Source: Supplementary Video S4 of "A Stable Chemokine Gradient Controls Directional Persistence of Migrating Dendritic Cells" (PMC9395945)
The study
The authors place mouse dendritic cells on fibronectin in a flow-based microfluidic chamber, expose them to precisely controlled fields of soluble chemokine, and track their migration and actin to learn how they sense direction.

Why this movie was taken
It tests a change of chemokine field during migration. LPS-matured bone marrow-derived dendritic cells from Lifeact-EGFP mice (green, F-actin) are first in a stable CCL19 gradient, which is then switched to uniform CCL19 (50 nM). Red is 10 kDa dextran Alexa Fluor 647, a stand-in showing where CCL19 is; the gradient runs horizontally, with the higher concentration on the right at the start. Coloured dots and lines are manually tracked cells and their paths; the colours only tell tracks apart. Single panel, confocal, 37 °C. The caption puts the switch 46 min after the start and gives one image every 2 s, though the file holds fewer frames than that; the printed clock runs from 00:00 to 57:40 min. No scale bar is visible.

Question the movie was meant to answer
How do the cells move in the CCL19 gradient, and does their movement change, or not, when the CCL19 becomes uniform?

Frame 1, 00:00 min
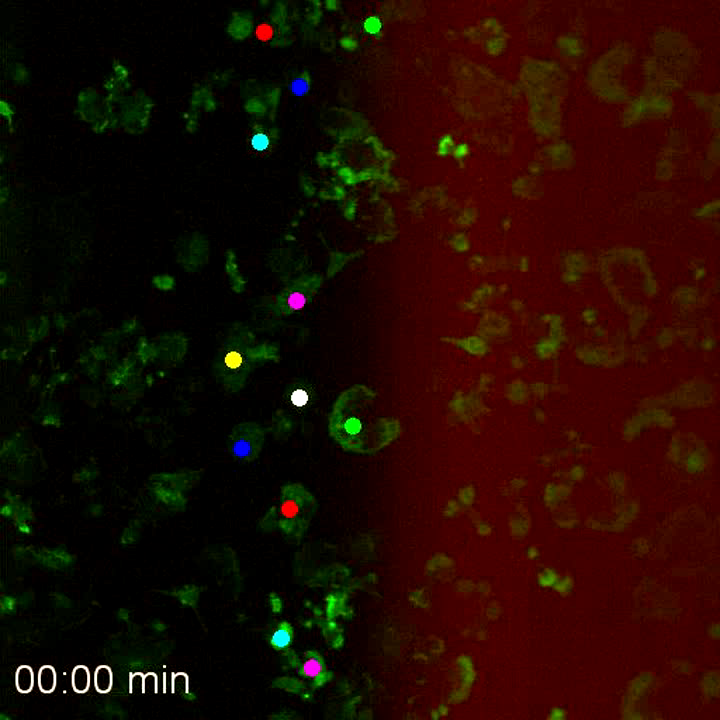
LPS-matured dendritic cells carry the receptor CCR7, which in the body guides them toward CCL19 and CCL21 on their way to lymph nodes. From other work on mature dendritic cells, CCR7 uses Gi proteins and MAP kinases for chemotaxis, RhoA, or Cdc42 and Rac in LPS-matured mouse cells, for actin and shape, and PI3K mainly for survival (PMC7174648). Rac would drive branched actin at a leading edge while Rho and myosin contract the rear; on fibronectin, integrins supply grip. A cell can read direction by comparing receptor occupancy across its body, or by sensing concentration rising over time. The switch to uniform CCL19 will remove the spatial difference while keeping receptors stimulated, so it tests whether directed movement needs a continuing gradient or can persist from established polarity.

For now the field is strongly asymmetric: the dextran stand-in is nearly absent on one side, climbs across a narrow zone and levels off beyond it. Only cells in or near that zone should experience much difference between front and back. The tracked cells lie on its low side, some probably seeing little chemokine yet. Lifeact shows mixed actin states, from compact bright cells to spread ones; one tracked cell at the foot of the gradient is a broad crescent with F-actin along its rim, suggesting active lamellar spreading. No paths exist yet, so shape alone cannot establish chemotaxis.

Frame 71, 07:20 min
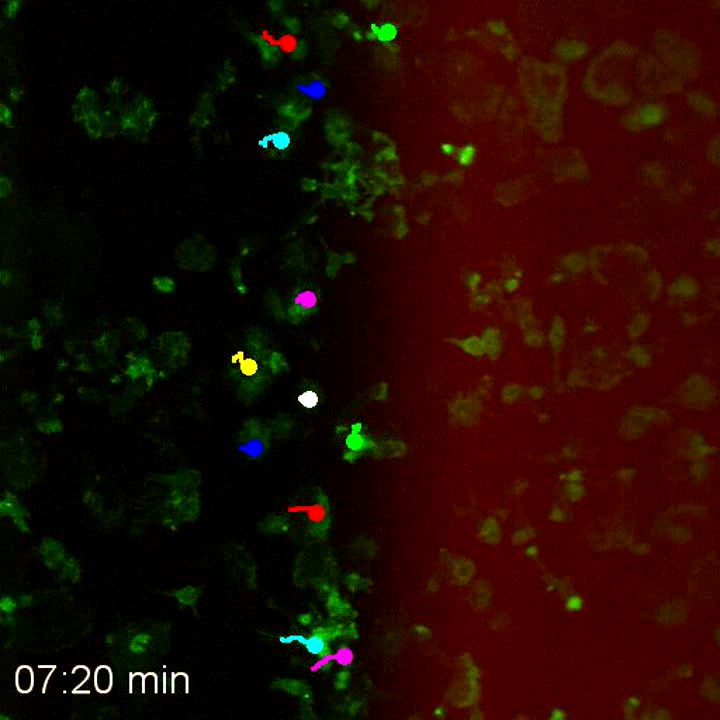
The dendritic cells along the foot of the gradient are turning the CCL19 difference into directed crawling: eleven of the twelve tracked cells have advanced mainly toward higher chemokine. Stage drift is an unlikely cause, since an untracked star-shaped cell farther down the gradient stays put. The dextran boundary also holds its place, so the cue is steady. Even cells where dextran looks almost absent move up-gradient, so they probably sense CCL19 at levels too low to see here, presumably through small differences in CCR7 occupancy that bias Rac-driven protrusion.

Responses vary. The two lowest tracked cells advance steadily and farthest, while the yellow-marked cell wanders before turning up-gradient and its white-marked neighbour barely moves. The crescent-shaped cell is the exception: its F-actin rim breaks up within about four minutes, leaving a smaller, lobed outline, and its track runs across the gradient. It has probably retracted its lamella and is repolarizing. Because the tracked cells were chosen by hand, they may overstate how uniform the response is.

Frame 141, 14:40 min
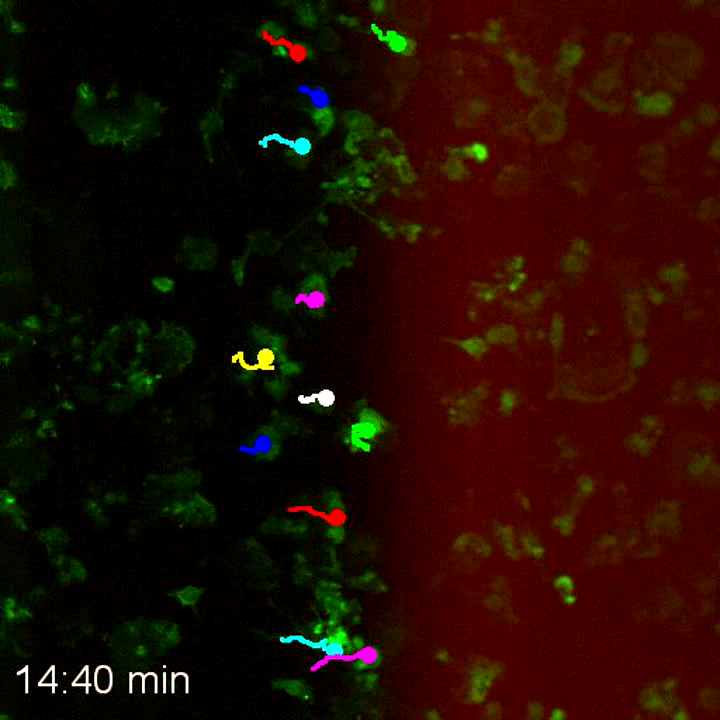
The dendritic cells keep chemotaxing in a field that has not changed: the dextran boundary is steady, and all twelve tracked cells end this interval farther up-gradient. The previously slow white-marked cell has now joined in, so its earlier stillness was probably a delay in polarizing rather than blindness to CCL19. Several early leaders, including the lowest two, advance less than before. The star-shaped cell still stays in place, again arguing against drift.

The former crescent cell turns up-gradient, then doubles back and loops while becoming a compact, lobed, F-actin-rich cell, so it makes little progress. The yellow-marked cell also advances, then briefly reverses. Protrusions probably compete for Rac activity in these cells, with CCR7 signalling biasing which one wins rather than dictating each step.

On the dextran plateau, untracked cells remodel their actin but show no obvious common drift. That fits chemokine without a difference across the cell, although high receptor occupancy or desensitization could also explain it.

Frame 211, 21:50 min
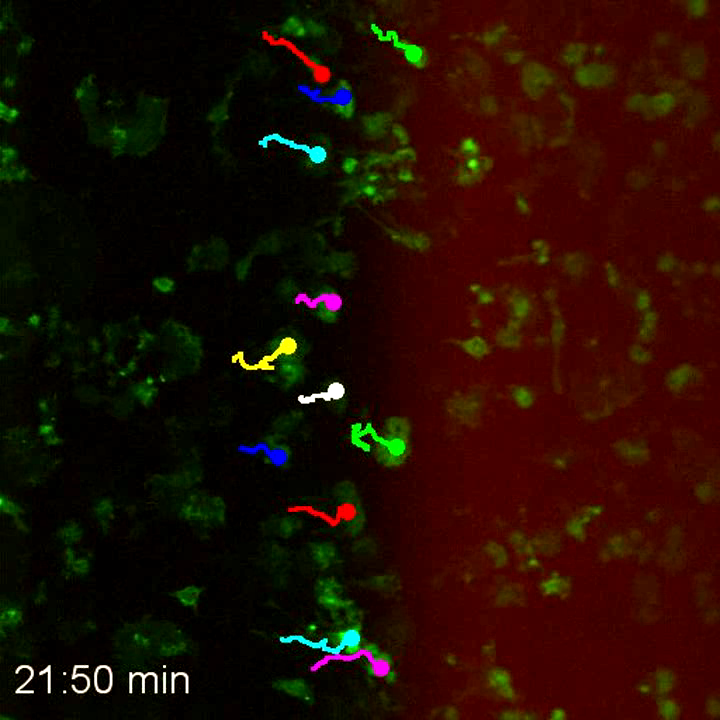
The dendritic cells at the foot of the gradient keep chemotaxing: all twelve tracked cells again end farther up-gradient, while the dextran boundary and the low-side star-shaped cell hold their places.

The clearest change is in the former crescent cell. It lingers in its loop until about 17 min, then commits up-gradient and makes the largest advance of the group. Its bright, compact F-actin mass opens into a broader, dimmer body as it moves, supporting the earlier guess that it was repolarizing. It now lies where dextran rises, so a stronger front-back difference in CCR7 occupancy may have helped one Rac-driven front win. The yellow-marked cell likewise replaces wandering with a fairly straight climb.

Other cells veer sideways, and the two lowest neighbours diverge while still advancing. This fits a biased walk, perhaps with contact between cells adding detours. Plateau cells change shape without an obvious shared direction, so chemokine presence alone still appears insufficient to orient them.

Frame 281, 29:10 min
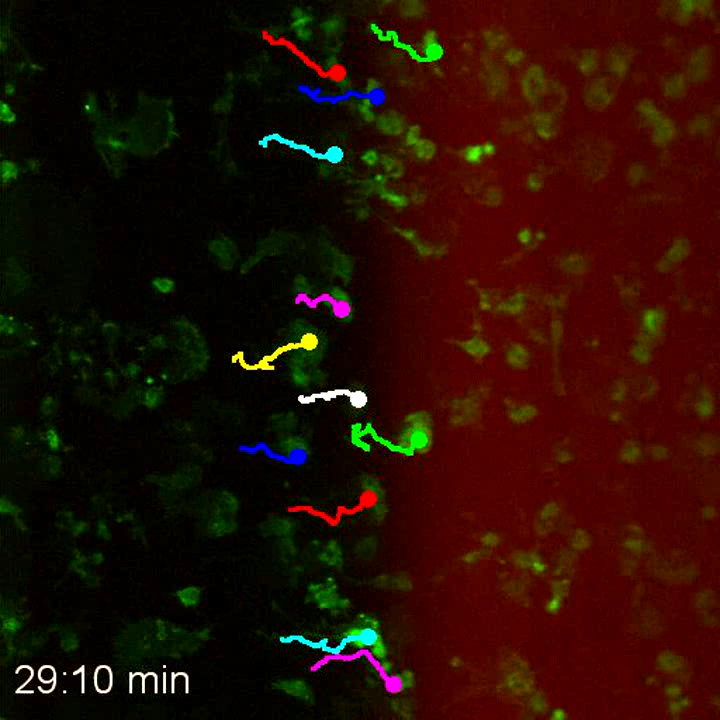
The dendritic cells keep chemotaxing in an unchanged CCL19 gradient: the dextran boundary is steady, and all twelve tracked cells again end farther up-gradient. At least one untracked spread cell well down the low side also creeps steadily in that direction, which slightly eases the concern about hand-picked cells, while the star-shaped cell still stays put.

The upper blue-marked cell, formerly slow, advances farthest and almost straight. The former crescent cell starts straight, then slows and sidesteps from about 25 to 28 min before resuming. Its F-actin is concentrated on the side it veers toward, so a lateral protrusion probably took over briefly. The lowest cell moves across the gradient at least as much as up it. CCR7 signalling thus seems to bias front choice repeatedly rather than lock it in.

The lower blue-marked cell, still in near-invisible dextran, keeps pace with most others, so speed does not simply follow local chemokine level. On the plateau, cells remodel actin without obvious common drift.

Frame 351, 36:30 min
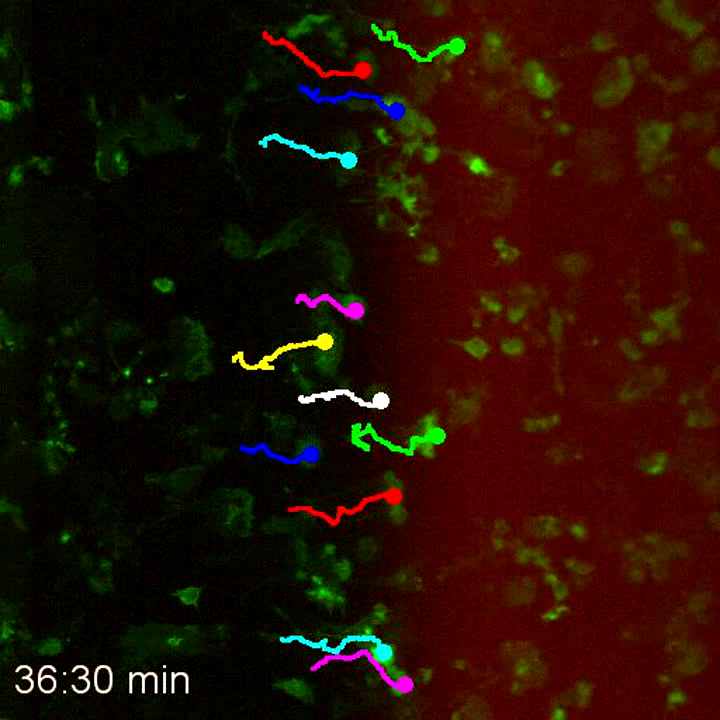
The dendritic cells keep chemotaxing at roughly their earlier average pace: all twelve tracked cells end farther up-gradient, while the dextran boundary and the star-shaped cell stay put. This sustained movement argues against CCR7 desensitization strong enough to erase direction sensing, even in the former crescent cell, now well into the dextran rise. That cell still remodels a lobed, F-actin-rich front as it advances, so protrusions probably keep competing.

Steering remains flexible. The lowest cell turns from its sideways run back up-gradient but makes one of the smallest advances, while its neighbour veers sideways toward it after about 34 min, perhaps through contact or a lateral protrusion. The lower blue-marked cell no longer keeps pace with most others, so very weak chemokine may limit progress, although one slow interval cannot show this. An untracked spread cell in near-invisible dextran also creeps up-gradient, again suggesting that the response extends beyond the selected cells. Plateau cells still remodel without an obvious shared drift.

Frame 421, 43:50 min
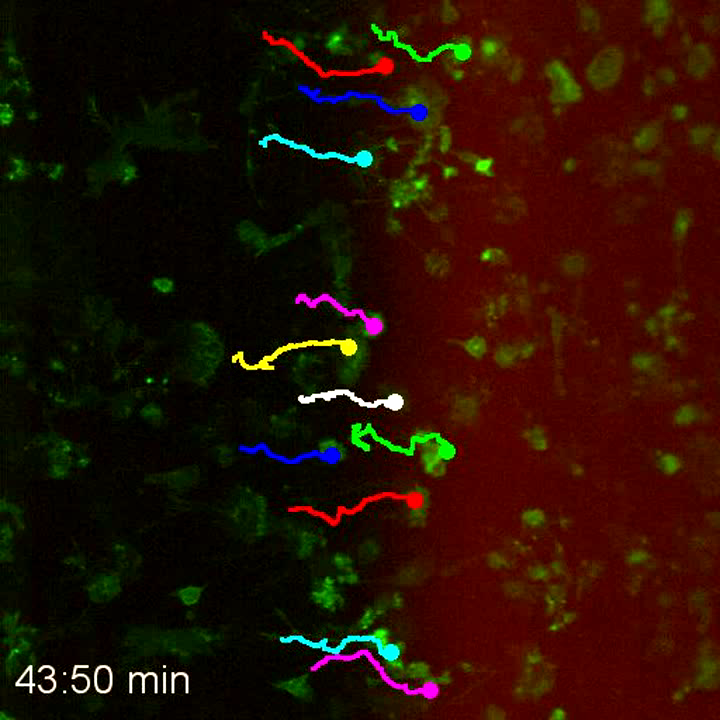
The dendritic cells are still chemotaxing just before the switch, so this interval gives the baseline for it: the dextran boundary is steady, and all twelve tracked cells end farther up-gradient. Two untracked spread cells in near-invisible dextran creep the same way, while the star-shaped cell stays put.

The lower blue-marked cell regains pace despite lying in the weakest dextran of the group, so its earlier lag was probably ordinary variation, not a shortage of CCL19. The upper green-marked cell, deepest in the dextran, barely moves, and the former crescent cell lingers until about 41 min, then swings sideways with its lobed F-actin mass. A shrinking relative difference in CCR7 occupancy near the plateau could weaken their bias, but one of the two lowest cells also nearly stalls farther back, so local pauses or contact remain possible. Its neighbour pauses until about 39 min, then makes the largest advance, showing that slowing can be temporary.

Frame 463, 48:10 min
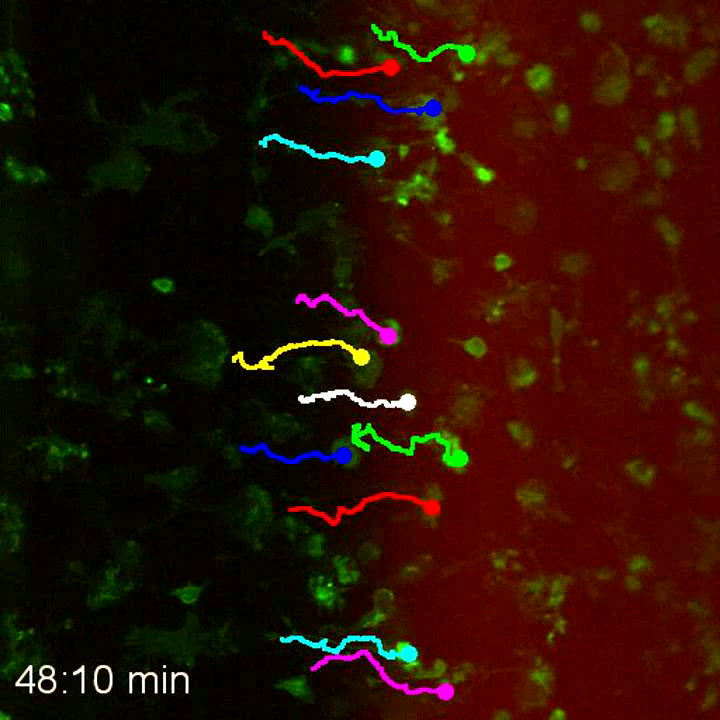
The dendritic cells are still chemotaxing in a gradient, because uniform CCL19 has not yet arrived, but the field has started to shift. After holding its place for over 40 minutes, the dextran rise creeps toward the low side from about 45 to 46 min, by a little less than the width of a compact cell, so the tracked cells see more chemokine over time while keeping a steep difference across them. This fits the captioned switch at 46 min if the new flow moves in slowly at first. The far low side remains nearly free of dextran at 48:10 min. Continued directed movement here therefore cannot be read as memory of polarity after the cue is gone.

All twelve tracked cells advance up-gradient, on average about a fifth faster than before, while the star-shaped cell stays put. A rising CCL19 level could add a temporal cue, though ordinary variation could explain the difference. The low-side partner of the lowest pair, which had nearly stalled, is now among the fastest, so its pause was temporary. The former crescent cell's lobed F-actin mass gathers around its advancing end as it moves obliquely up-gradient. The upper green-marked cell remains slowest, but its upper red-marked neighbour, farther back, is also slow, so a weak signal near the plateau is probably not the whole explanation.

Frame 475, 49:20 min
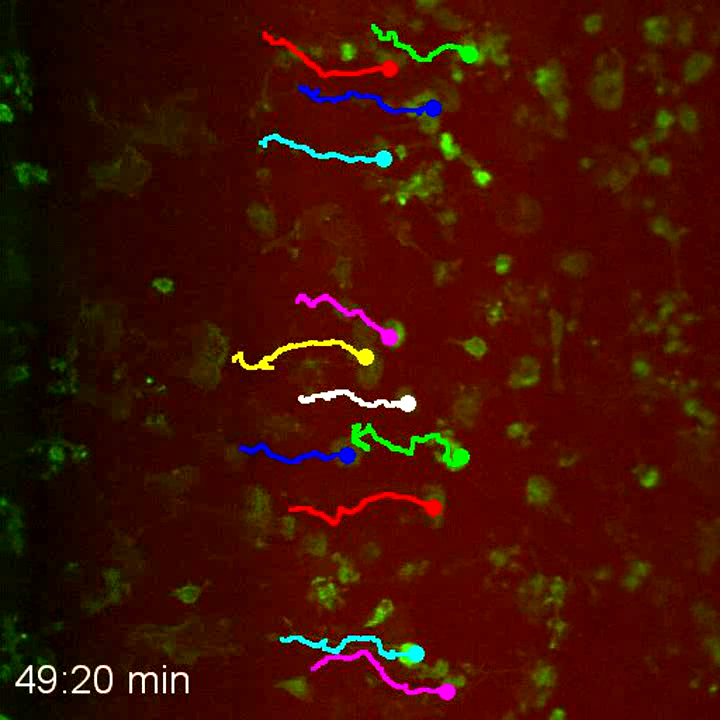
The dendritic cells are losing their standing CCL19 gradient as the chemokine solution sweeps into the low side. At 48:20 min the dextran rise jumps past the tracked cells, and by 48:30 they are immersed, with a steep edge still behind them that holds for about 40 seconds. Between 49:10 and 49:20 that edge gives way to a shallower ramp across the low side. The main change therefore comes over two minutes after the captioned switch, and the far low side is still not uniform. The jump is unequal: dextran rises about fourfold around the rearmost tracked cells and hardly at all around the leaders near the plateau.

No tracked cell clearly turns back. Their average advance is close to baseline, with the upper and lowest cyan-marked cells leading and several others nearly still. Seventy seconds is too short to call this persistence or slowing. The passing edge also pointed the old way and raised CCL19 over time, so CCR7 could have received a brief directional or temporal cue; existing Rac-driven fronts may also be carrying on. The star-shaped and compact low-side cells, newly bathed in dextran, stay put, so a rapid rise in CCL19 does not move them at once.

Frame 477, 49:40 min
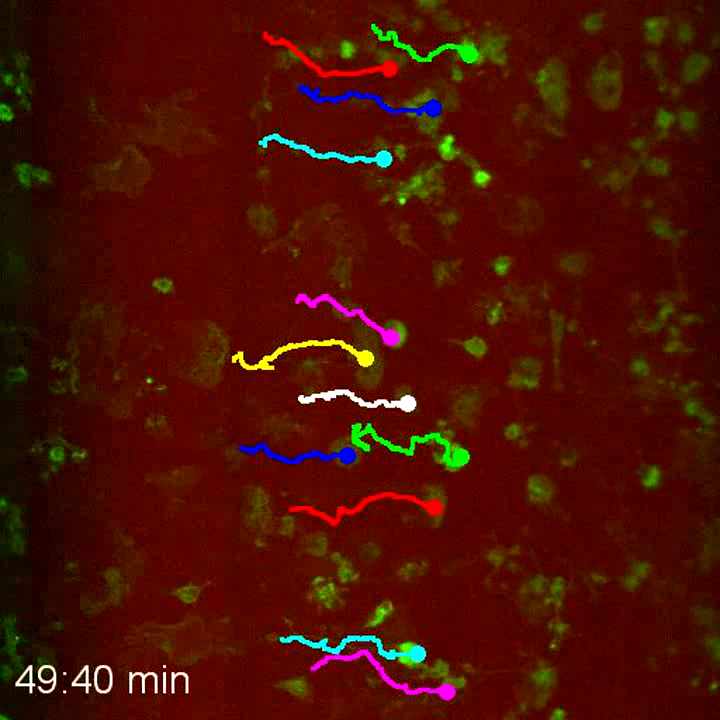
The dendritic cells around the tracks have now lost most of the spatial cue. The dextran rise finishes filling the low side within about 20 seconds and roughly levels with the tracked area. The extreme low-side margin stays dark, and the far high-side margin has just begun to dim, so the new field is even in the middle but falls away at both ends. From here, any continued bias in the tracked cells would have to come mainly from polarity or signalling already established, or from the brief rise in CCL19.

No tracked cell turns back or visibly repolarizes. The lowest cyan-marked cell and the upper magenta-marked cell inch onward, while most others barely move, but at baseline speed a cell would cover very little ground in this time, so this is not evidence of slowing.

In Dictyostelium, a sudden uniform chemoattractant rise triggers transient peripheral F-actin assembly within seconds (PMC3795335). Here the newly bathed star-shaped and compact cells keep their shape, with no obvious Lifeact surge, though a weak or very brief response could be missed under the brightening dextran.

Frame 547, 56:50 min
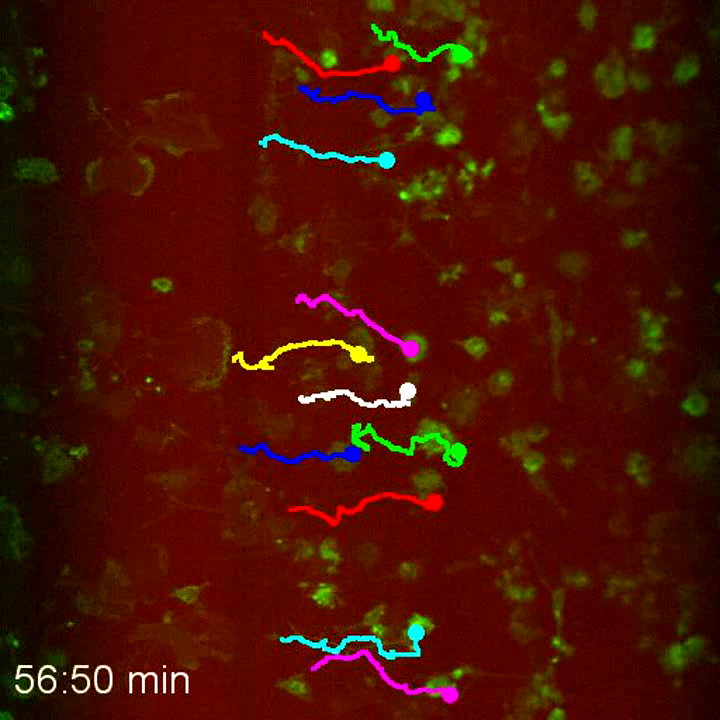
The dendritic cells have lost their shared direction now that CCL19 is nearly even around them. The tracked group's advance fades by about 51 min and is almost nil over these seven minutes. The yellow-, upper blue- and upper green-marked cells back up slightly, the white- and lower cyan-marked cells turn sideways, and the former crescent cell makes a small loop. Only the upper magenta-marked cell keeps its old course at about its former pace, so established polarity may outlast the cue in some cells, or this may be chance.

Protrusion continues without one agreed front. Newly bathed spread cells on the low side build sharper Lifeact rims; one is edged almost all round by about 51 min, then holds two opposed F-actin arcs. Uniform CCR7 stimulation probably permits protrusion but no longer favours one front. Tracked cells travel roughly half as far per minute, so desensitization could contribute. However, cells already near the plateau lose their advance too although their dextran rose only slightly, which favours loss of the difference.

Near the far high-side margin, where dextran now falls off outward, untracked cells drift on average back toward the centre, including a bright cell that had gone outward before. They may be following a new reversed gradient, but dextran alone cannot prove it, and one tailed cell was already heading inward.

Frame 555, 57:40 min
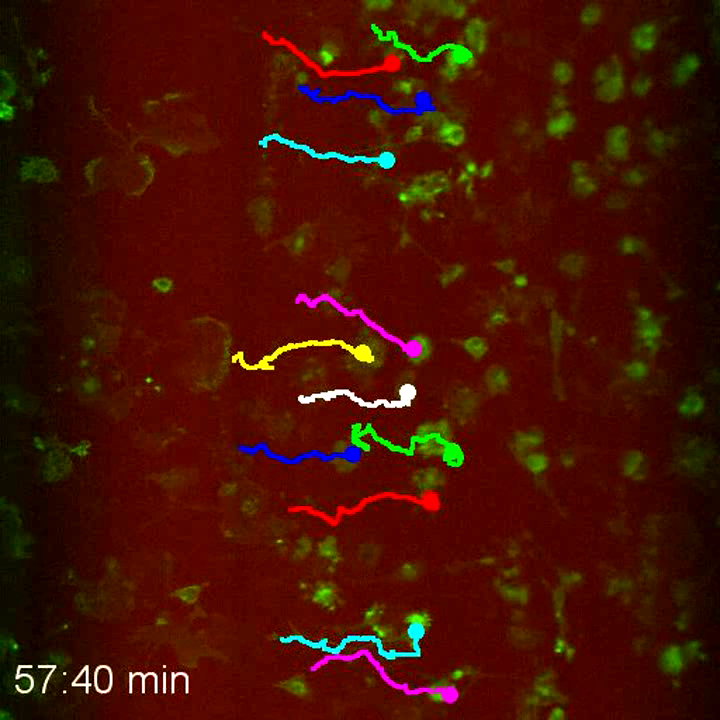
The dendritic cells remain without a shared direction while the dextran field stays nearly even around them. Of the twelve tracked cells, the yellow- and upper magenta-marked ones edge the old way, the lower red-marked and former crescent cells edge back, and the rest hardly move. At baseline pace a cell would cover only a little ground in 50 seconds, so this interval extends the earlier loss of bias rather than proving it.

The yellow-marked cell resumes its old heading, so its backing up was a fluctuation, not a lasting reversal. The lower cyan-marked cell keeps a bright Lifeact tuft on the side it turned toward, so Rac-driven protrusion probably still operates there without a gradient favouring one side.

Overall, the cells advanced while the CCL19 gradient lasted and mostly lost that advance within minutes of its levelling, suggesting that CCR7 must keep reading a difference. The magenta-marked cell's persistence and the possible desensitization at higher CCL19 remain unresolved.

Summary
LPS-matured dendritic cells turn a spatial difference in CCL19 into directed crawling, probably because CCR7 signalling repeatedly biases which actin-rich protrusion wins. The dextran boundary held its place until about 45 min, then crept slightly toward the low side; up to 48:10 all twelve tracked cells ended far up-gradient. Individual cells started late, paused, looped or sidestepped, so this was a biased walk with flexible fronts. The former crescent cell lost its F-actin rim, compacted, repolarized and committed up-gradient at about 17 min. Plateau cells remodelled actin without an obvious shared direction.

The captioned switch at 46 min fits the start of that creep, but the main change swept over the tracked cells at about 48:20; by 49:40 dextran was nearly even around the tracks, though it fell away at both far margins. Group advance along the old axis faded by about 51 min and then stayed near zero while cells stalled, turned sideways or backed up. Actin remodelling continued, and one newly bathed low-side cell came to hold two opposed Lifeact rims, so the motility machinery still worked but had lost a common direction. Only the upper magenta-marked cell kept its course and pace.

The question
In the gradient the cells chemotax: between 00:00 and 43:50 min all twelve advance up-gradient, and they keep doing so until the new field arrives. Their movement does change once CCL19 becomes nearly uniform. Between 49:20 and 57:40 the average advance is about 2% or less of that expected from their earlier pace, and only one cell clearly continues.

The movie answers clearly that shared direction is lost within minutes. It answers only partly why. Many cells are also exposed to more CCL19, so saturation or desensitization could contribute, yet cells already near the plateau stop advancing too although their dextran rises only slightly. Loss of the spatial difference is therefore the likelier cause. The uniform period is short, the far margins are darker, and tracks were hand-picked in one run.

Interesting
First, tracked cells, and some untracked ones, advance where dextran is almost invisible. CCR7 may read very shallow, dilute gradients. I am fairly sure of the movement, less of the explanation, since in collagen gels dextran and labelled CCR7 ligands form differently shaped gradients (PMC9234131). Test with labelled CCL19, dose series and CCR7-deficient cells.

Second, the upper magenta-marked cell holds its heading and pace for eight minutes after the field levels. Polarity memory may vary between cells, but one in twelve could be chance. Track many cells for longer, with front and rear markers, and test Rac or MAP kinase inhibition.

Third, several spread low-side cells gain sharper Lifeact rims after dextran reaches them, one on two opposed sides, while the star-shaped cell stays put throughout. Uniform CCL19 may trigger non-directional spreading in some cells, and responsiveness may differ with maturation. Confidence is moderate, because focus could contribute. Repeat with buffer-only switches, basal-membrane imaging and CCR7 staining afterwards.

Fourth, after the switch cells near the far high-side margin drift on average toward the centre, as dextran begins to fall off outward there. If they follow this reversed difference, cells long exposed to high CCL19 can still read direction, which would argue against desensitization. Confidence is low to moderate: few cells are involved and at least one was already heading inward. Test with a deliberate gradient reversal and tracking of every cell.

